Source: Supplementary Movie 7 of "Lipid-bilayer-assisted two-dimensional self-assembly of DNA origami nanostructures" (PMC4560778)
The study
The authors place flat DNA origami units, folded from M13mp18 single-stranded DNA and staple strands, on a mica-supported bilayer of the zwitterionic lipid DOPC in Mg2+-containing buffer, and image them in liquid by high-speed atomic force microscopy (AFM). No cells are involved.

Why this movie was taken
It belongs to a test of how the origami concentration applied affects what the units do on the bilayer. The units are cross-shaped; their four edges carry single-stranded T4 tails (four thymines) to prevent end-to-end stacking. Here the bilayer was treated with 5 nM origami; a companion movie used 1 nM, and the usual deposition is 10 nM. Single panel, greyscale AFM topography, no fluorescent label; brighter should mean higher. Field 800 nm × 600 nm; 0.2 frames per second (one frame every 5 s), 41 frames; played ten times faster than real time. No clock or scale bar is visible in the frames supplied. AFM scans line by line, so horizontal streaks can occur.

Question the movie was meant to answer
At this concentration, how are the cross-shaped units arranged on the bilayer, and do their positions and arrangement change over time?

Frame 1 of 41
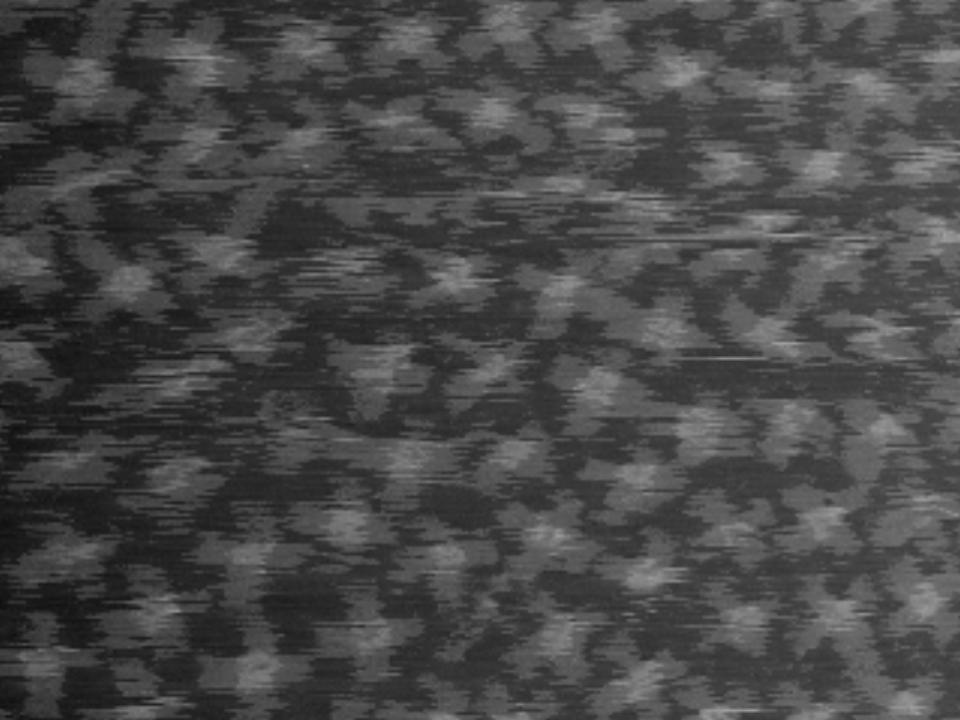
The system is a two-dimensional crowd of DNA crosses held loosely on a fluid lipid surface. Each cross is a viral single strand folded by staples. DOPC carries no net charge, so Mg2+ probably bridges the DNA phosphates and the lipid headgroups. In related work this attachment is weak enough for origami to slide sideways while staying adsorbed. The T4 tails block the blunt-end stacking that would lock arms end to end, leaving crowding, repulsion and weaker contacts to set the arrangement. The experiment asks whether 5 nM origami packs the bilayer tightly enough to order the units or leaves them free to move.

At the start, the bilayer is already well populated: several dozen crosses lie flat, often about 100 nm or less apart, with lower, bare membrane between them. Many show four arms and a higher centre, probably where the two arms of the cross overlap. Neighbours approach or touch, and short rows appear in places, but orientations vary and irregular gaps remain, so I see no continuous lattice. Many outlines are broken from one scan line to the next, as expected if units shift or rotate during the scan, although tip disturbance could contribute. One frame cannot separate these or show whether the arrangement is lasting.

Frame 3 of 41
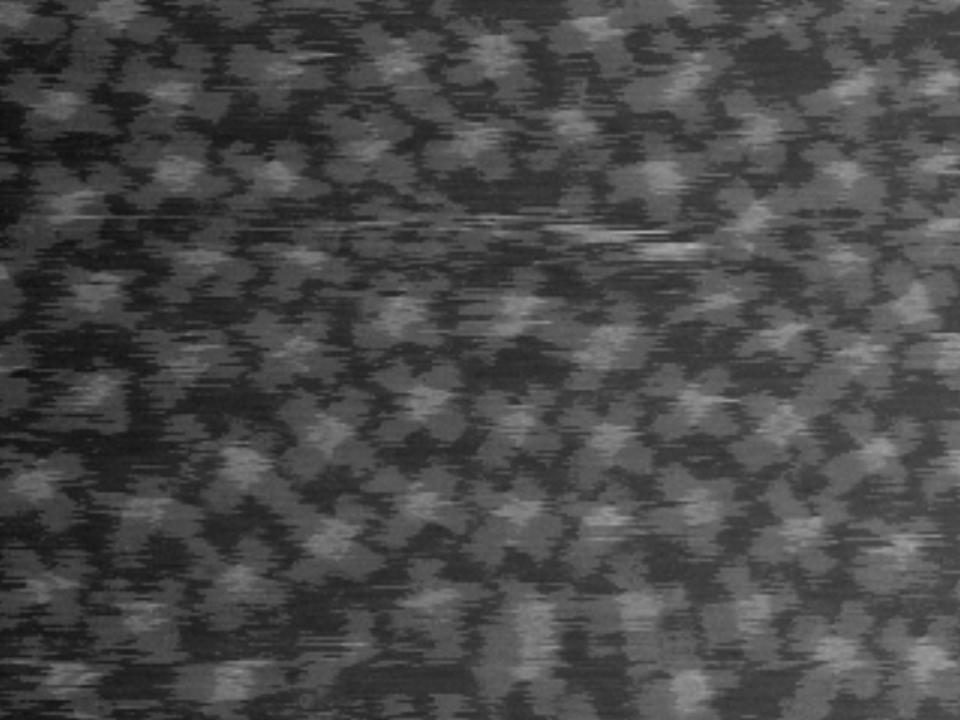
The crosses are adsorbed but mobile: over these 10 s neighbours shift relative to one another, turn and repack. In the middle of the crowd, units that briefly lie with their arms nearly upright give way to units with mostly diagonal arms. Uniform scanner drift could move the whole layer but could not make that change, so the units must rotate or swap places. At this spacing and frame interval I cannot follow each cross with confidence.

Some crosses now sit in short rows about 75–85 nm apart, making a small, roughly square patch below the centre, while irregular gaps remain elsewhere and a new one opens near the upper right. The total number of units looks similar, so redistribution explains this better than large-scale arrival from solution. Probably thermal diffusion on the fluid DOPC keeps rearranging them, with crowding favouring local order and the T4 tails preventing arm-end locking. Whether the patch lasts is still open, and pushing by the tip may contribute to the motion.

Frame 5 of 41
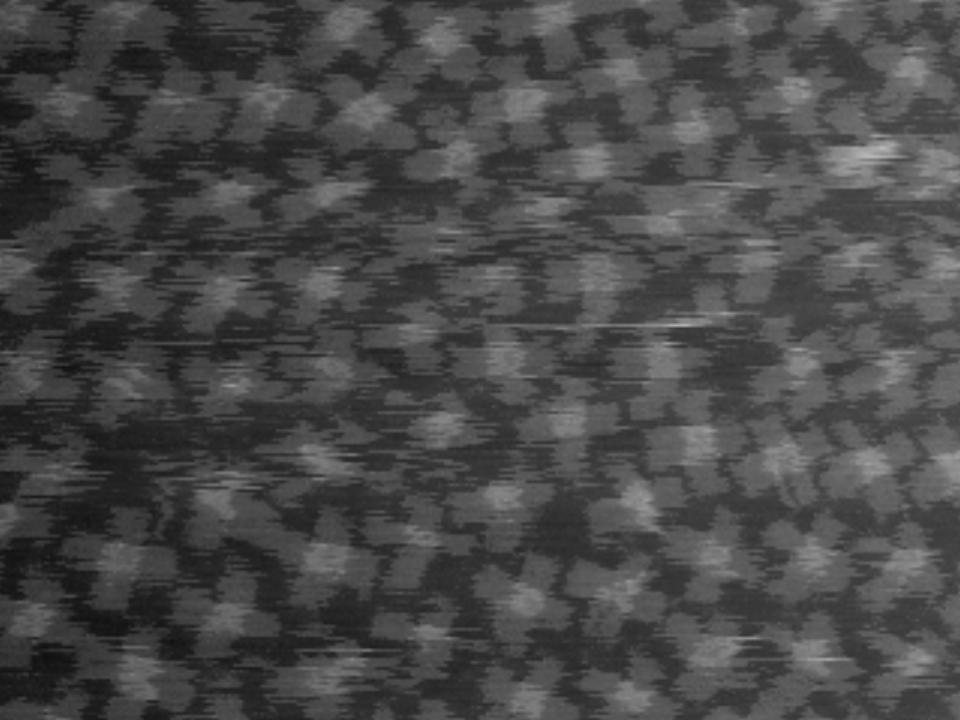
The crosses keep repacking, and their local order looks short-lived. The roughly square patch below the centre has gone from that spot within 10 s, leaving loosely spaced crosses around an open gap. Meanwhile, short rows now lie in the left half above the middle, about 80–100 nm apart along each row, and near the lower right edge, about 80 nm apart. I cannot follow individual crosses between scans, so the lower-right group could be newly assembled or partly carried there by movement of the whole layer.

The crosses remain abundant with no obvious net gain, which still favours rearrangement over large-scale adsorption. Probably each unit diffuses until neighbours confine it, and arms nest into the spaces between adjacent arms. Without end-to-end stacking, thermal motion can readily undo such packing. Several lower-right crosses have four clear arms, consistent with slower motion when caged, while those above the centre appear smeared by movement during the scan or by the tip. At this density I see small ordered domains, not a stable lattice.

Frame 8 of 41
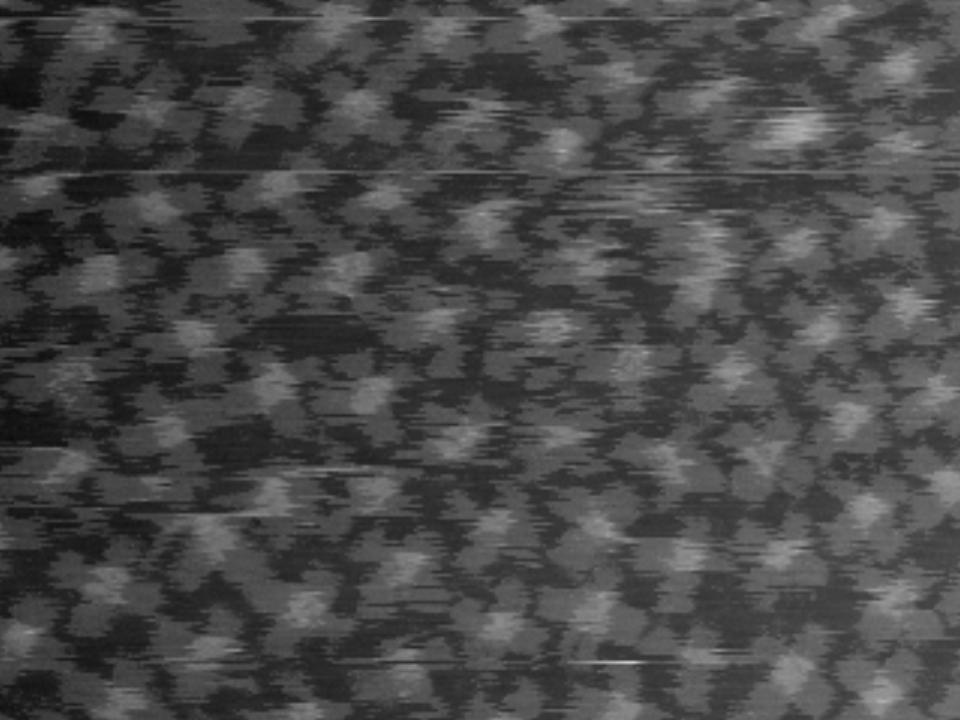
The crosses rearrange at an uneven pace, and some groups now outlast a scan before they give way. The short rows in the left half and the two rows of three at lower right both persist for 10 s; in the middle 5 s the typical cross shifts only about 12 nm, probably because neighbours cage one another. In the last 5 s the left-hand rows shear apart, with gaps opening left of centre. The lower-right rows bend gradually, and bare bilayer has opened between them, although by nearest match their six units are all still close by. Toward the right edge, a tilted row of about three crosses keeps its form over the last 5 s while shifting slightly. With no obvious change in coverage, this again points to redistribution on the DOPC.

Two taller features add something. An elongated raised patch right of centre lasts at least 10 s, and an especially tall spot near the upper right stays in one neighbourhood while moving. They may be crosses with overlapping arms, or misfolded or aggregated origami; height alone cannot tell. Their persistence makes momentary tip noise unlikely, though streaks through the upper one suggest it is loosely held or disturbed by the tip.

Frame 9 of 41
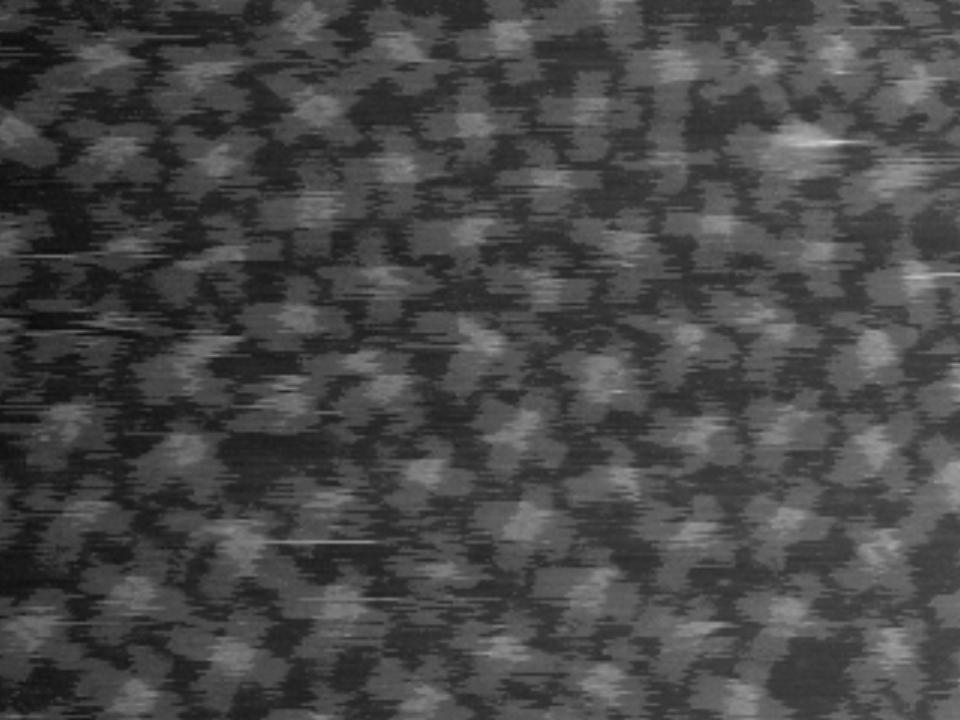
The layer undergoes a sweeping rearrangement: in this single 5 s step almost every cross leaves its site, yet local packing re-forms at once. Between nearest matches the typical shift is about 30 nm, only about one cross in twenty stays within 15 nm, and the earlier pattern is essentially lost. No single shift of the whole layer restores it, so uniform drift cannot be the cause. Probably many cages opened together, though tip pushing or a scan missing from the record could look the same, and individual identities are uncertain.

At the right, where a tilted row had held its form, crosses now make a small, roughly square patch of about three by three, 70–85 nm apart. If nearest positions are the same units, its rightmost column slid one way and the columns beside it the other.

The elongated raised patch is gone, and a separate upright cross with four readable arms lies there. That favours a transient overlap over a fixed aggregate, although the object may simply have moved away. The tall spot persists nearby, still streaked. Just below the square patch, bare bilayer opens where a cross had been; with coverage similar, such vacancies probably let neighbours turn and slide.

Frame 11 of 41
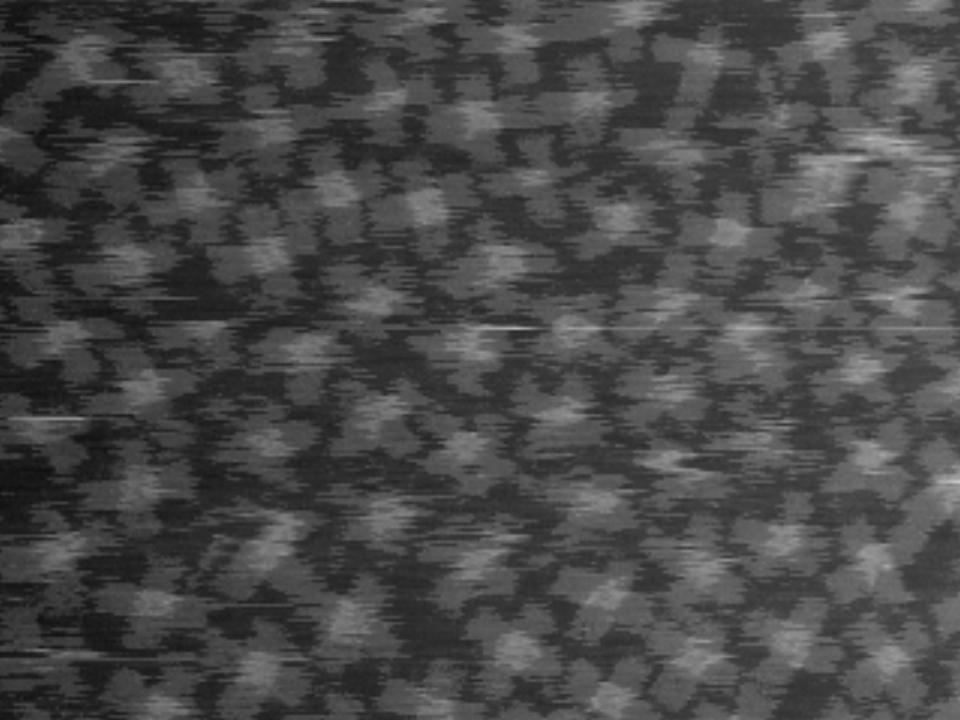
The crosses first settle almost everywhere, then loosen again, so the sweeping rearrangement is followed by a brief layer-wide arrest. Over the first 5 s the typical cross shifts only about 8 nm, and nearly three-quarters stay within 15 nm of their sites. Over the next 5 s the typical shift doubles to about 16 nm. Probably units that had just found room cage one another until a fluctuation opens the packing.

The release is uneven. At the right, a file of three crosses about 80–85 nm apart keeps its positions to within roughly 15–20 nm over the full 10 s. The square patch beside it tilts, and by 10 s its inner units are displaced and smeared, so it was not a rigid crystal. Slightly lower, two rows of three now sit about 75–80 nm apart, partly filling the gap noted last time.

Below the centre, a gap wider than one arm opened after 5 s and is now occupied by shifted neighbours; I see no clear net gain. The tall spot has spread into a lower, broader, streaked patch. This weakens the idea of a compact permanent aggregate and fits overlapping units slipping apart, although tip disturbance could do the same.

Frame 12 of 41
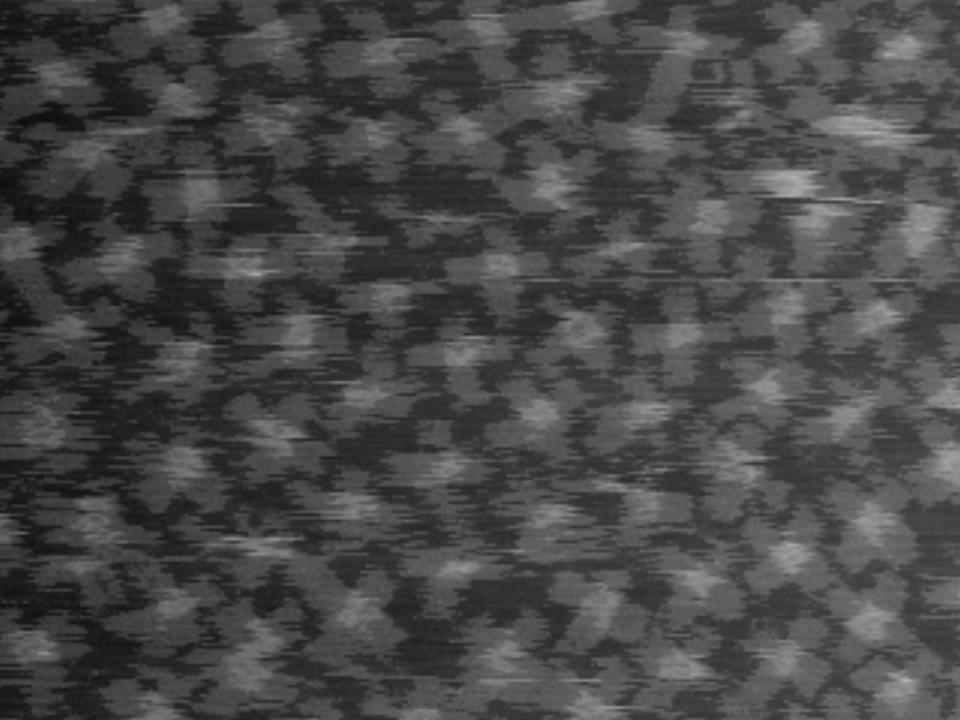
The crosses regain local order where their packing had just loosened. Midway down the right half, units that were smeared 5 s ago are replaced by a gently curved row of four, about 75–90 nm apart, with three more in a row above. Their clearer arms suggest that neighbours now cage them long enough to be scanned.

Caging does not hold the file at the far right: its centres are now offset by about 30–50 nm, while the column just inside it stays within roughly 20 nm. Whichever way the file slid, this is relative motion, not whole-layer drift. Crosses above and left of centre have also vacated a pair of sites, exposing a strip of bilayer. Probably the units exchange free space by diffusion, since coverage looks unchanged.

The broad tall patch is replaced by two tall spots about 80 nm apart, consistent with overlapping units separating. The lower spot ends abruptly along a scan line, so one object jumping during the scan remains possible.

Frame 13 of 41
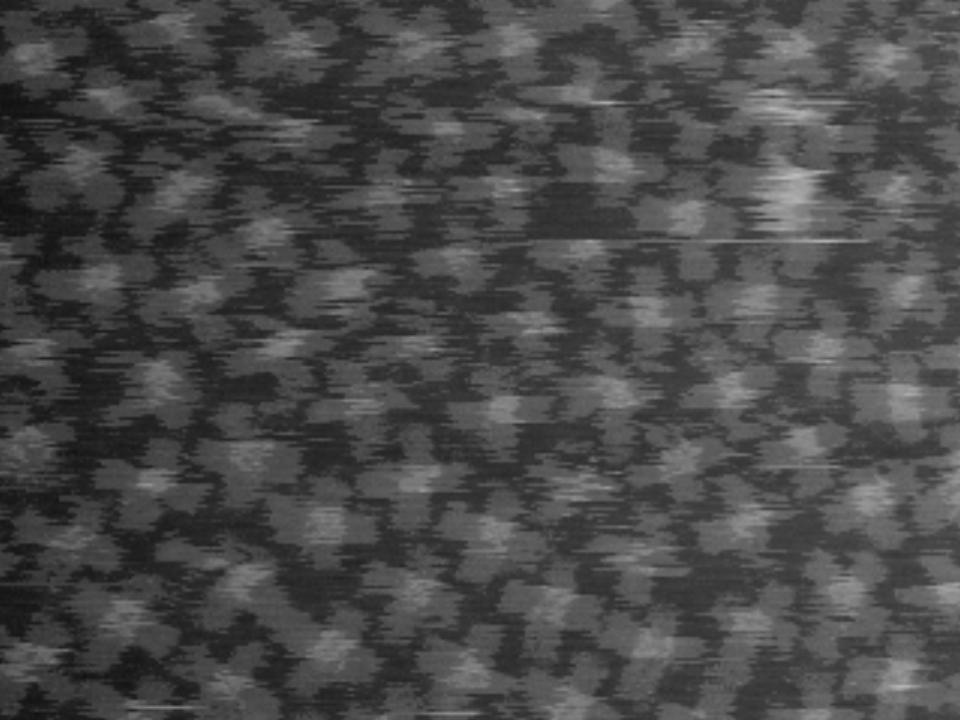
The crosses now move largely together, with neighbours keeping their contacts for at least 5 s while the group slides. Matching nearest positions, the curved row of four and the three above it reappear in the same order, displaced about 20–50 nm, mainly to the left. Many units elsewhere share that direction: moving the whole layer back by about 30 nm restores much of its earlier pattern. Scanner drift or sliding of the crowded layer could supply this common part.

Drift cannot explain the rest: crosses at left also shift downward, many at lower right shift upward, and one near the lower-right corner barely moves. The row also bends more sharply at its right end, and most of its inner spacings widen to roughly 90–100 nm. Probably cages deform as units diffuse, without neighbours having to swap. The strip left bare last time is partly refilled, with no obvious net gain in units.

Two tall spots remain about 75 nm apart but are oriented differently, which makes two separate objects more likely than one jumping mid-scan. Both are still streaked, so this is not settled.

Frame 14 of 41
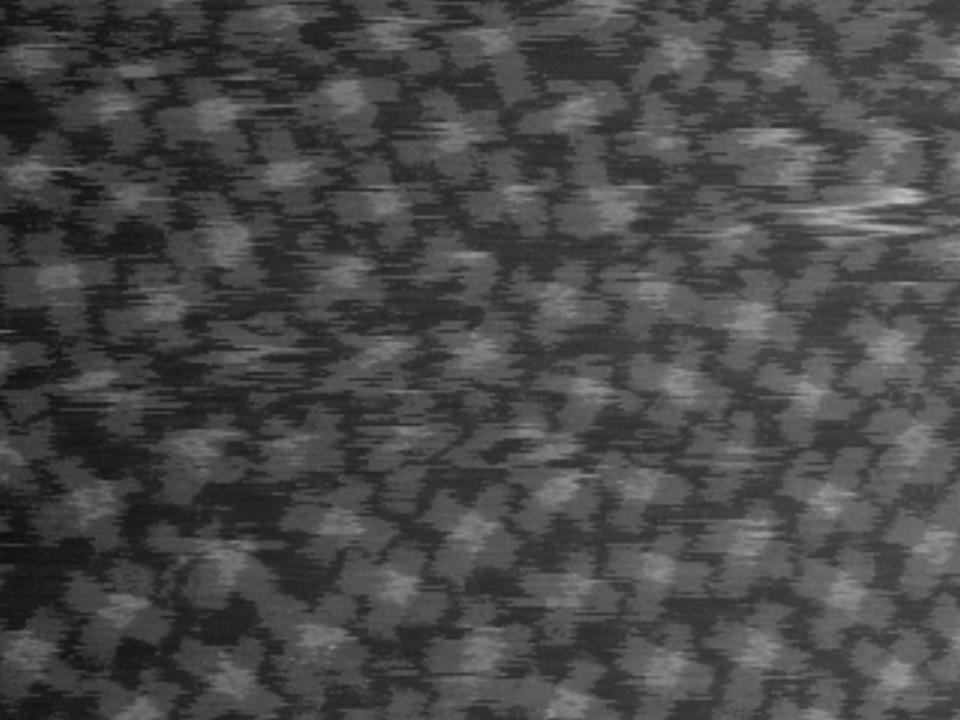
The crosses lose their shared motion: some neighbourhoods are now caged while others flow past them. In the lower right, several crosses stay within about 20–25 nm of their earlier sites, two of them almost unmoved, while others higher on the right shift downward by roughly 35–45 nm. At the same height on the left, nearest matches still move about 30 nm leftward, so scanner drift cannot explain the difference.

Lower-right neighbours tighten into two tilted rows. The upper row has five crosses about 70–87 nm apart, where gaps had been 85–105 nm, so mobile units probably crowd against slower ones without end locking. Left of centre, smeared crosses suggest faster motion, and matching there is uncertain.

The upper tall spot is now a lower, streaked patch. The other is replaced by a zigzag spanning about 80–90 nm within a few tenths of a second of scanning, suggesting a loosely held object swinging sideways or being dragged by the tip. This weakens my earlier reading of two separate objects.

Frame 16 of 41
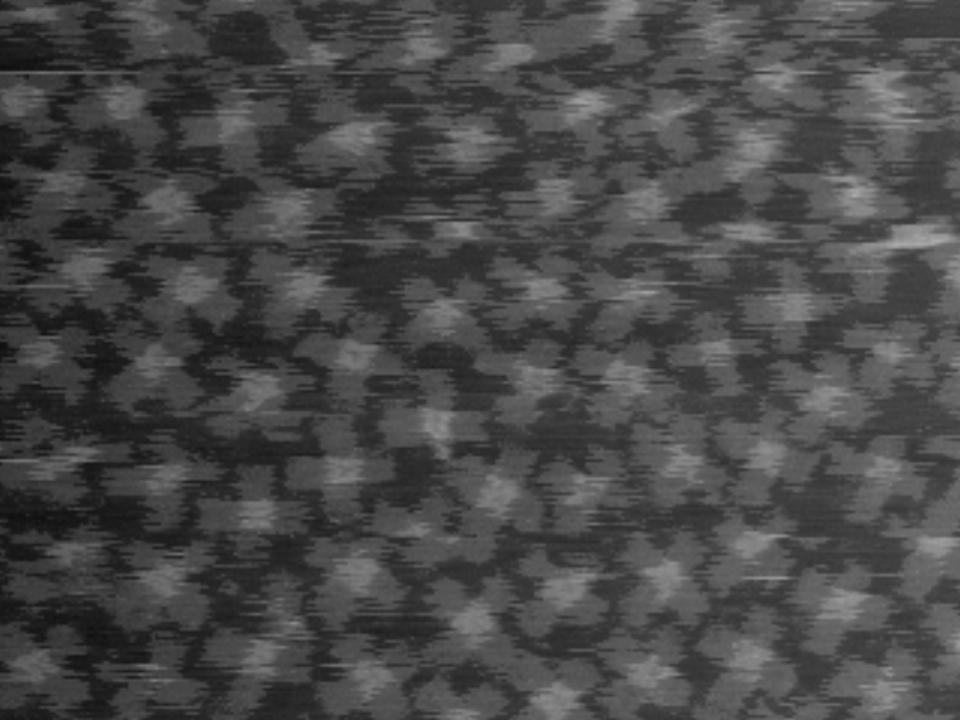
The crosses on the left slow enough to be imaged as discrete units, while the middle of the crowd shears past its lower edge. Where units were smeared 10 s ago, clear four-armed crosses now sit in loose rows about 70–95 nm apart. No net gain is obvious, so neighbours probably caged one another as they spread out. The arms still point in different directions, making this local spacing rather than a lattice.

One cross left of centre has a distinctive tall centre with a small trailing point. In the last 5 s it appears to slide left by about 50 nm, while neighbours above and below it shift about 25 nm and several lower units stay within 20 nm. That difference argues against uniform drift. A gap opened near the lower left at 5 s and is now occupied, so vacancies remain short-lived.

The zigzag moved, then disappeared, leaving a short tall streak near the right edge. A loosely held or tip-dragged object still fits, but the number of objects is unresolved.

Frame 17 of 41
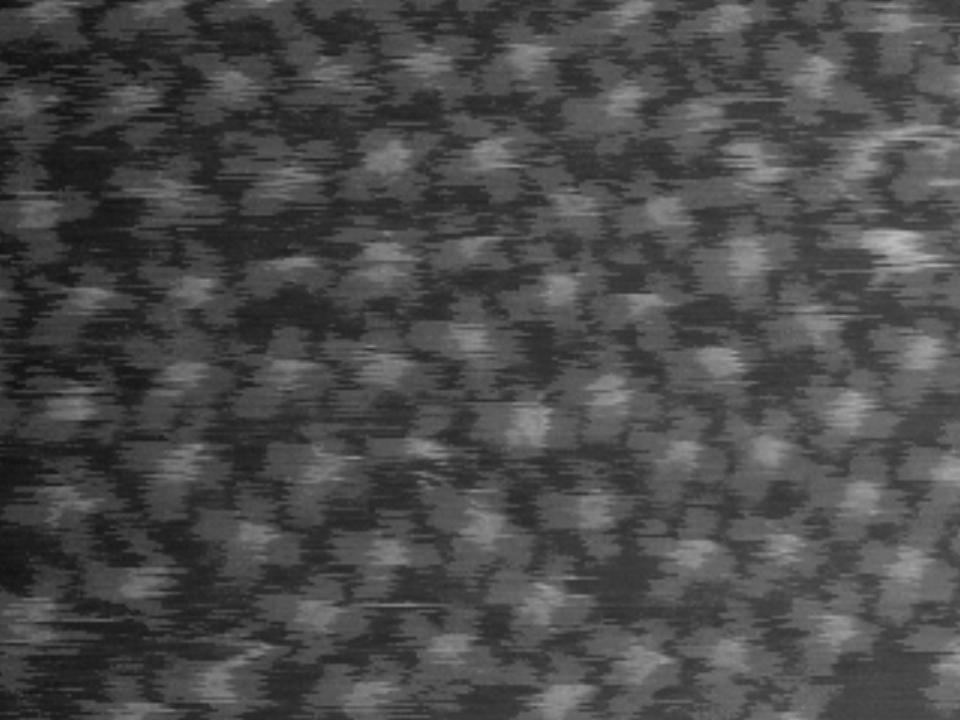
The crosses trade free space locally: units slide into bare bilayer and leave vacancies behind, while a few neighbours stay caged. Left of centre, crosses now occupy a strip that was bare 5 s ago, and a comparable gap opens just beside it. One of these crosses is split by a break between scan lines, as expected if it jumped while being scanned, though the tip could have nudged it.

Toward the lower right, two adjacent crosses stay within about 5 nm and a pair lower down within about 15 nm, yet the nearest matches between them shift about 30 nm rightward, widening a gap behind them. Several crosses in the upper middle also shift rightward by 20–35 nm, reversing the earlier leftward movement. Uniform scanner drift cannot explain this contrast; probably diffusion moves units wherever neighbours leave room.

The bottom-right corner loses a cross, but it may only have left the field. Near the right edge, the tall streak gives way to a streaked spot and a curved raised feature, so overlapping units or loose material both remain possible.

